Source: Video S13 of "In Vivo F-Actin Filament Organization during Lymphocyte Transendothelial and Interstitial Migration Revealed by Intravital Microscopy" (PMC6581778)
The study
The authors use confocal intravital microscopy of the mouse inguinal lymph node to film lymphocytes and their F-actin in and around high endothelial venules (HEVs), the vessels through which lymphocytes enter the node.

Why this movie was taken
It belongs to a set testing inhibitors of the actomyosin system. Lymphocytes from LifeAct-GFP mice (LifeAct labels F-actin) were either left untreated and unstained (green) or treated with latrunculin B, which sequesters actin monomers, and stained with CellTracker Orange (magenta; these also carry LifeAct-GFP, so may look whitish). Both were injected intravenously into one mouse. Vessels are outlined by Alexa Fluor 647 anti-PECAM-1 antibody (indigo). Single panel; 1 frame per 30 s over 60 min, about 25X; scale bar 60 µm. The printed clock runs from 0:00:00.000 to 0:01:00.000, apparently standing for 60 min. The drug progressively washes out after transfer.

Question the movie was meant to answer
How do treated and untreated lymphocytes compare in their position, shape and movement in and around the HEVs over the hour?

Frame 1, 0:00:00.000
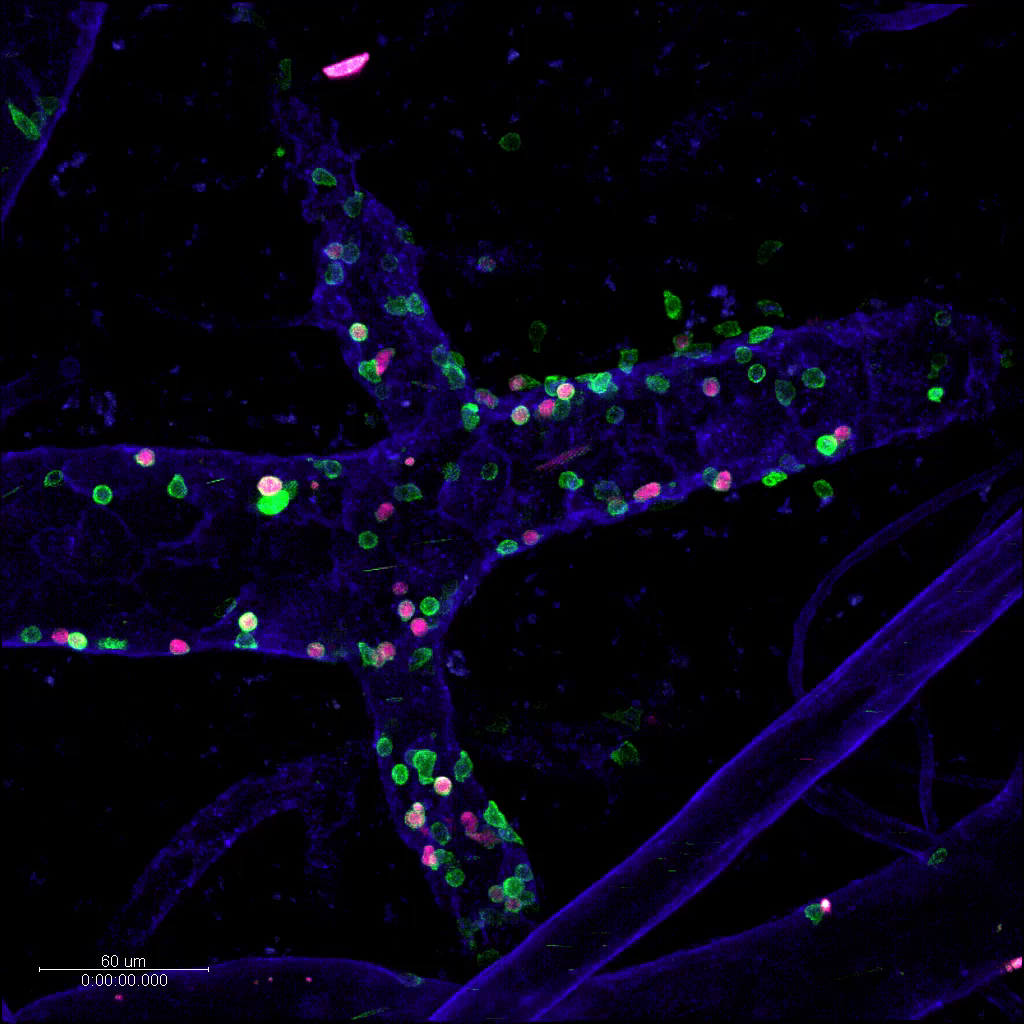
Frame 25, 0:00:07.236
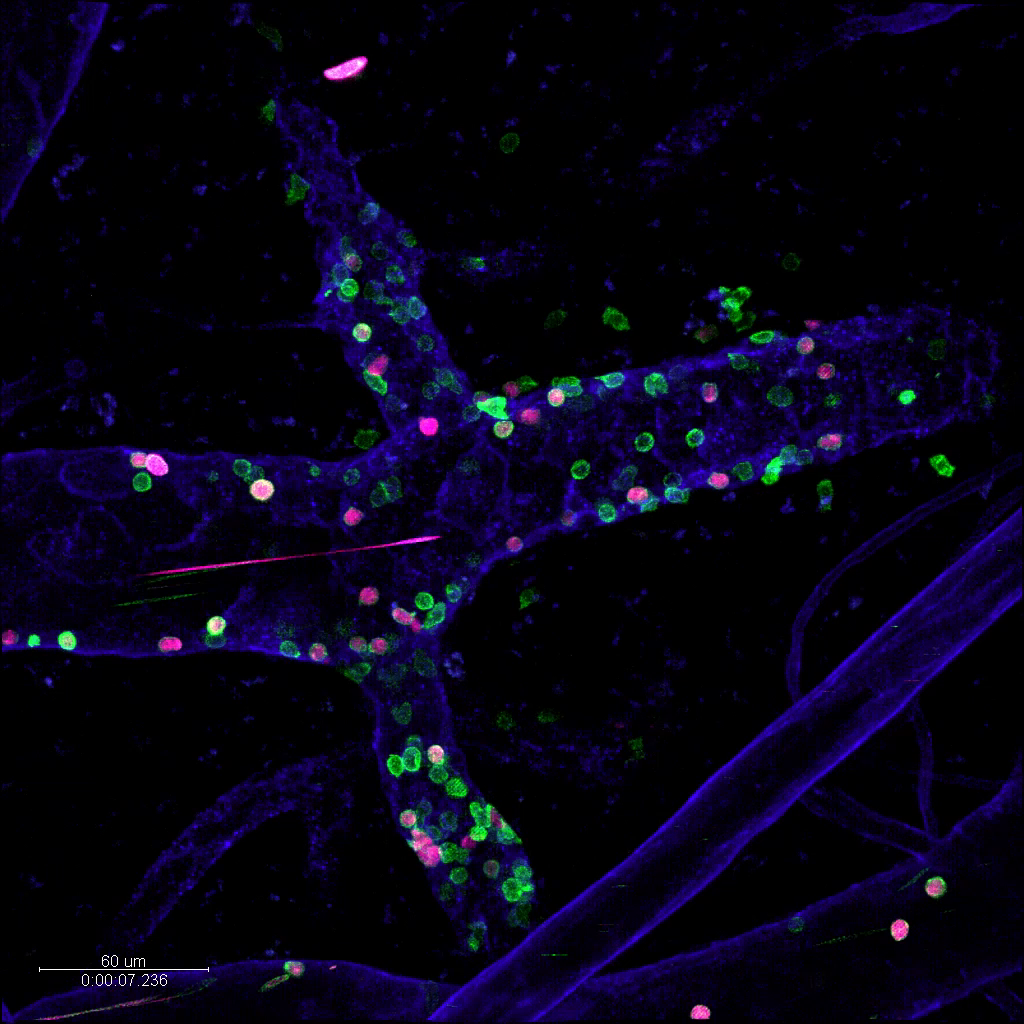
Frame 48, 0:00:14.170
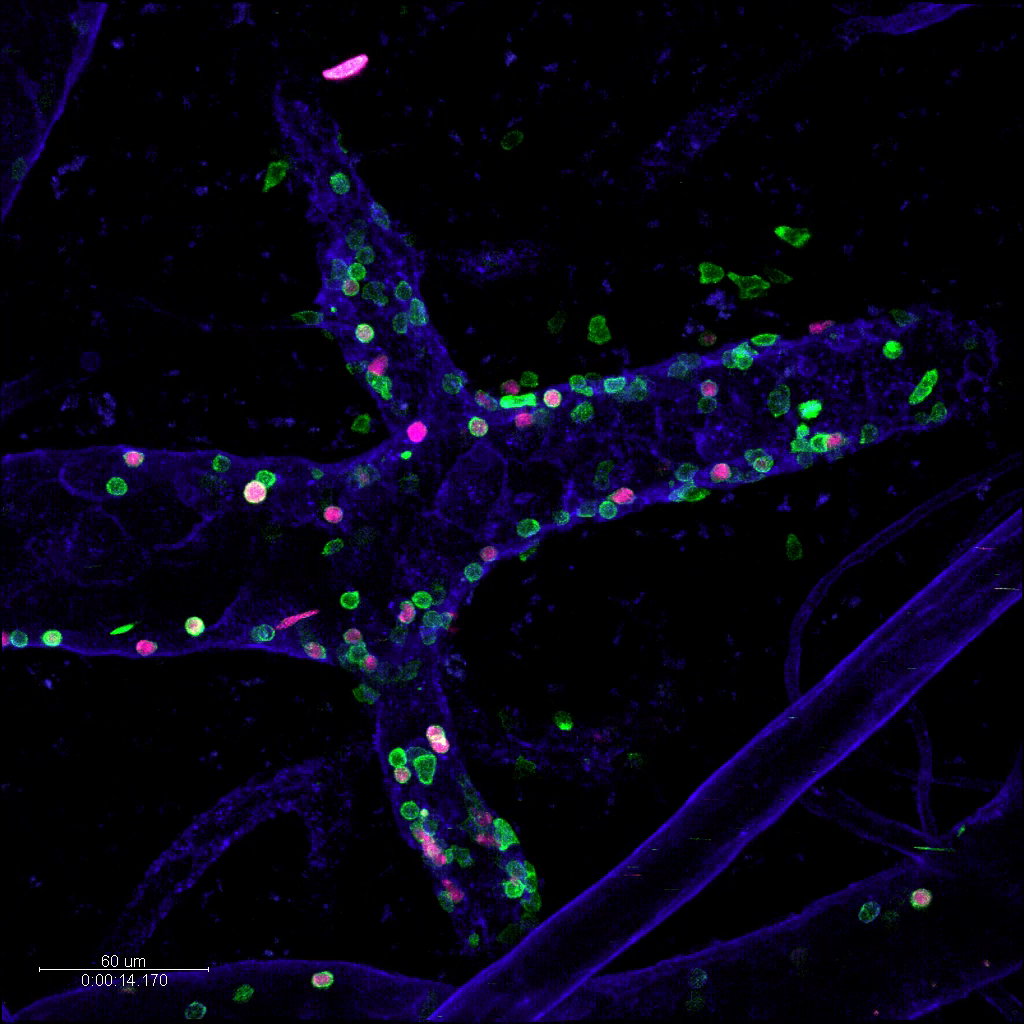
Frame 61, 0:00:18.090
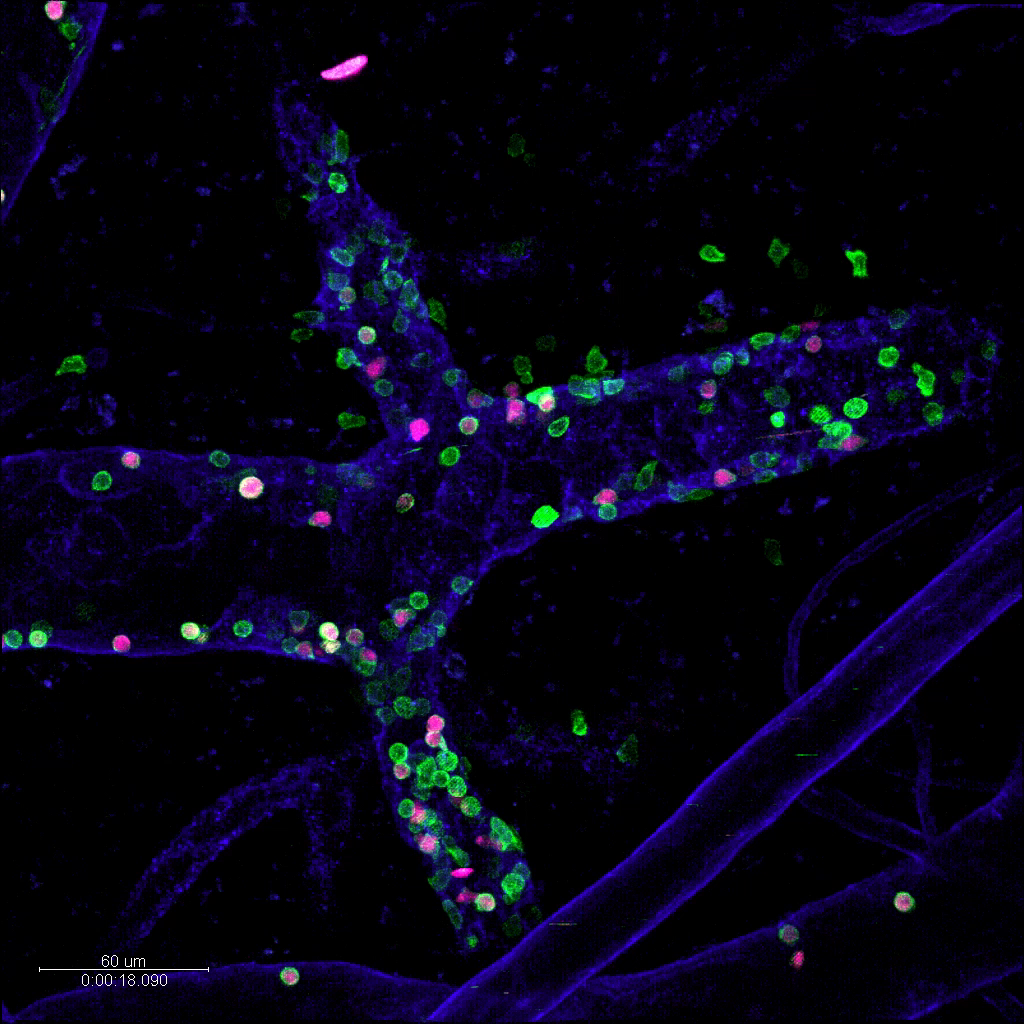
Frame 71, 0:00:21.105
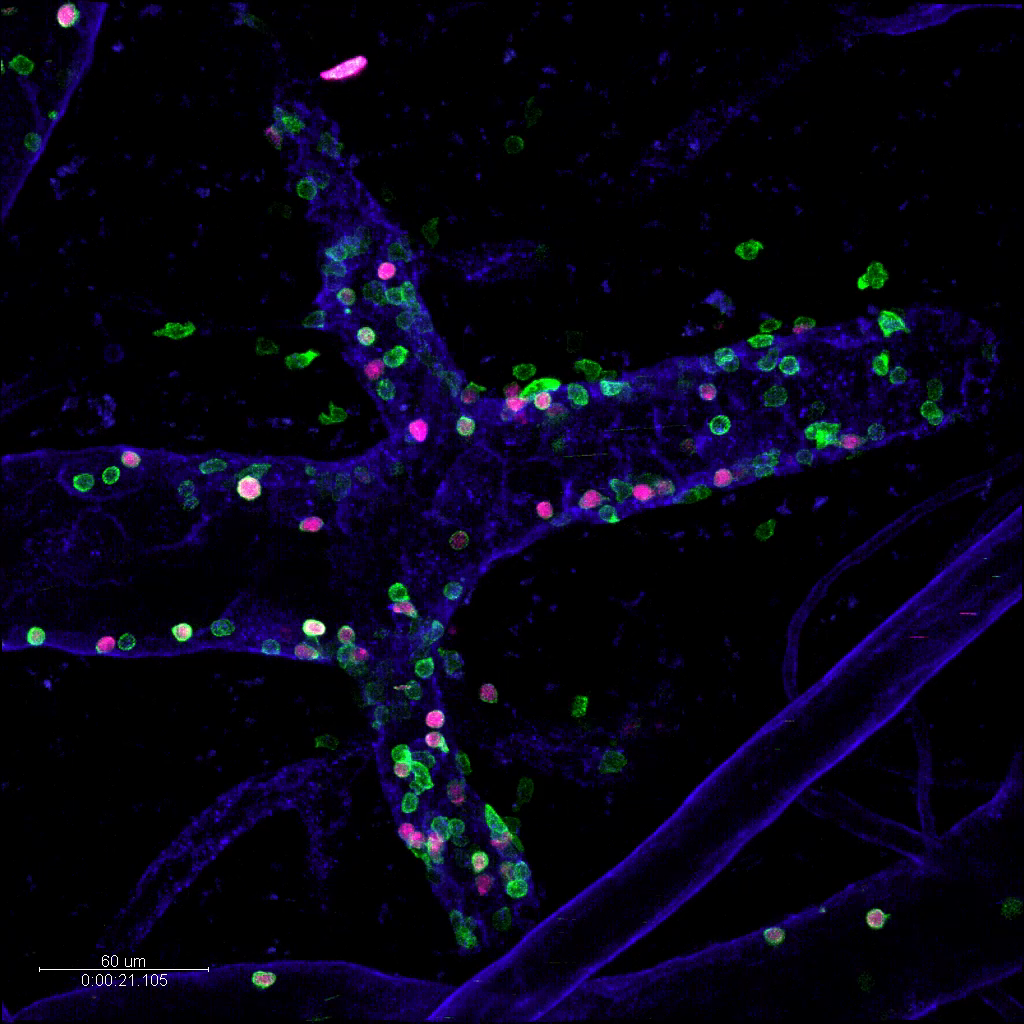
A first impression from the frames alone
Treated cells creep downstream at nearly constant, cell-specific speeds for most of the hour without detaching. Frames: two pale treated cells on the trunk's lower wall appear to travel about 55-60 µm each in 40-50 min (roughly 1.1-1.4 µm/min by the scale bar and printed clock). A treated cell over the trunk face covers a similar distance at a similar speed. All three stay mostly round. A large treated cell about 10-20 µm from the last one creeps only about 15 µm in the whole hour. The notes describe slip in short windows; followed end to end it looks like steady creep rather than stop-and-go. Known: integrin and selectin bonds break and reform under force. Inference: with crawling weak, speed may be set by each cell's bond number or by tethers, giving a long-lived state between rolling and firm arrest, far slower than ordinary rolling.

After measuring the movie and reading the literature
Stuck lymphocytes slide slowly along one vessel wall
In one lymph-node vein, round white blood cells attached to its widest stretch slid one way, probably with the blood, for tens of minutes, but they sped up and stalled, some vanished, and at least one undrugged cell beside them did the same, so a special steady state made by the drug is not supported.

The tests that would settle cause could not be run: blood velocity is unmeasured, no integrin was blocked, and polarity was not scored. The untreated movie also shows no clear drift: mmc3 trunk tracks split 11 against 10 of 30, and CK-666 movie mmc17 is mixed. What follows concerns one vessel, with partial support from one other.

A lymphocyte caught in a lymph-node vein normally rolls, arrests, crawls and leaves. The first reader proposed that latrunculin-treated cells instead slip downstream at steady, cell-specific speeds without detaching. The slide is real. Constancy, permanent attachment and the drug link are not supported.

The file holds 61 distinct images. All four named cells move left, the probable downstream direction, as unbroken tracks. With 3.5 µm of drift removed they average 0.86, 1.16, 1.33 and 0.19 µm per image. In all four, speed varies more than localisation noise allows; the face cell ranges from 0.8 to 2.8. Two of four vanish before the end. Detachment is the simplest reading, though not the only one.

Untreated cells argue against a drug-made state. A round dye-negative cell can be followed by eye through images 0-47, touching a neighbour only once, and covers 59 µm at about 1.4 µm per image. It is the only long untreated trunk track. Across drift-corrected trunk tracks, 11 of 13 dyed and 6 of 7 green go the same way; several are short or near the junction. No speed difference was detected, but seven green tracks could not exclude one.

Position in the vessel matters at least in part. Dyed trunk tracks outpace those in the right and lower branches (p = 0.004, 0.034); for green cells the right-branch comparison misses significance (p = 0.078; lower 0.010), and those right-branch cells also lean downstream, 16 against 9 of 29. The second latrunculin movie, mmc13, shows a one-way bias in 11 of 15 dyed and 13 of 18 green tracks; its tissue drift runs the other way.

Time is uncertain up to twofold. Figure S7, this very field at 90 min, favours about a minute per image; the caption and interstitial steps leave 30 s possible.

Figure S7 confirms latrunculin B but tracks only cells that have left the vessel. Figures 6 and 7 report adhesion, rolling, failure and persistence. Downstream motion 'as if passively propelled' is known for B cells on VCAM-1 and downstream migration for T cells. Left as new is one in vivo example in this trunk; passive push, guided crawling and bond number remain untested.

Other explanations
1) Latrunculin-made steady slip with speed set by bond number (first reader): about 10%. For: treated cells stay round and 2 of 4 persist to the end; no clear drift in untreated mmc3. Against: the long dye-negative track, speed changes in 4 of 4, loss in 2 of 4. Bond number is not visible.
2) Specifically active downstream crawling, as described on VCAM-1: about 25%. For: known in vitro; drug washes out; the green cell shows small points in a few images (by eye). Against: cells mostly round; polarity was not measured.
3) Another cause, such as contact with passing cells or vessel geometry: about 5%, untested.
4) Tissue drift: excluded for the faster cells (3.5 µm against about 40-67 µm). In mmc13 the drift is mainly vertical (about 45 px, 8 µm) and about 17 px (3 µm) leftward, opposite to the cells, so it does not create their rightward motion.
5) Replacement by other cells: not seen for the named cells.
6) Speed set by size: one large cell, possibly a doublet; cannot be tested.

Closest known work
Nearest: PMC5741619 (opened): marginal zone B cells on high VCAM-1 or high flow move down the flow 'as if being passively propelled by shear force'; LFA-1 blockade leads to displacement in spleen. Same kind of motion; differs in cell, site and no latrunculin.
PMC6527389 (opened): CD4 T cells migrate downstream on VCAM-1, or on HUVEC with LFA-1 blocked; in vitro, active migration.
PMC9715433 (opened): HEV steps in vivo including intraluminal crawling; no drug; no downstream creep in the passages read.
PMC6581778 (source, opened): same movie and field; reports roundness, failure and persistence.
PMC7013535 (abstract only): catch-bond adhesion model.
Left as new: slow one-way shift seen in vivo in one HEV trunk, in dyed and at least one undyed cell.

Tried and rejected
R2 as proof of constant speed: rejected for window speeds against simulated noise. Printed clock as a true clock: not safe, though Fig S7 supports about 1 min per image. Uncorrected trunk counts (12/13) replaced by drift-corrected 11/13. Trunk region in checks starts at y = 490 and cuts off most of the long green track; it was checked separately. Drift elsewhere: mmc17 medians 0.17 green (4 v 2 of 7) and 0.20 dyed (17 v 10 of 31); mmc3 trunk 0.04 (11 v 10 of 30); flow direction assumed in both. mmc13 dyed v green p = 0.96, medians 0.70 and 0.46 µm/min, not drift-corrected. Eight searches returned no report of the same in vivo creep.

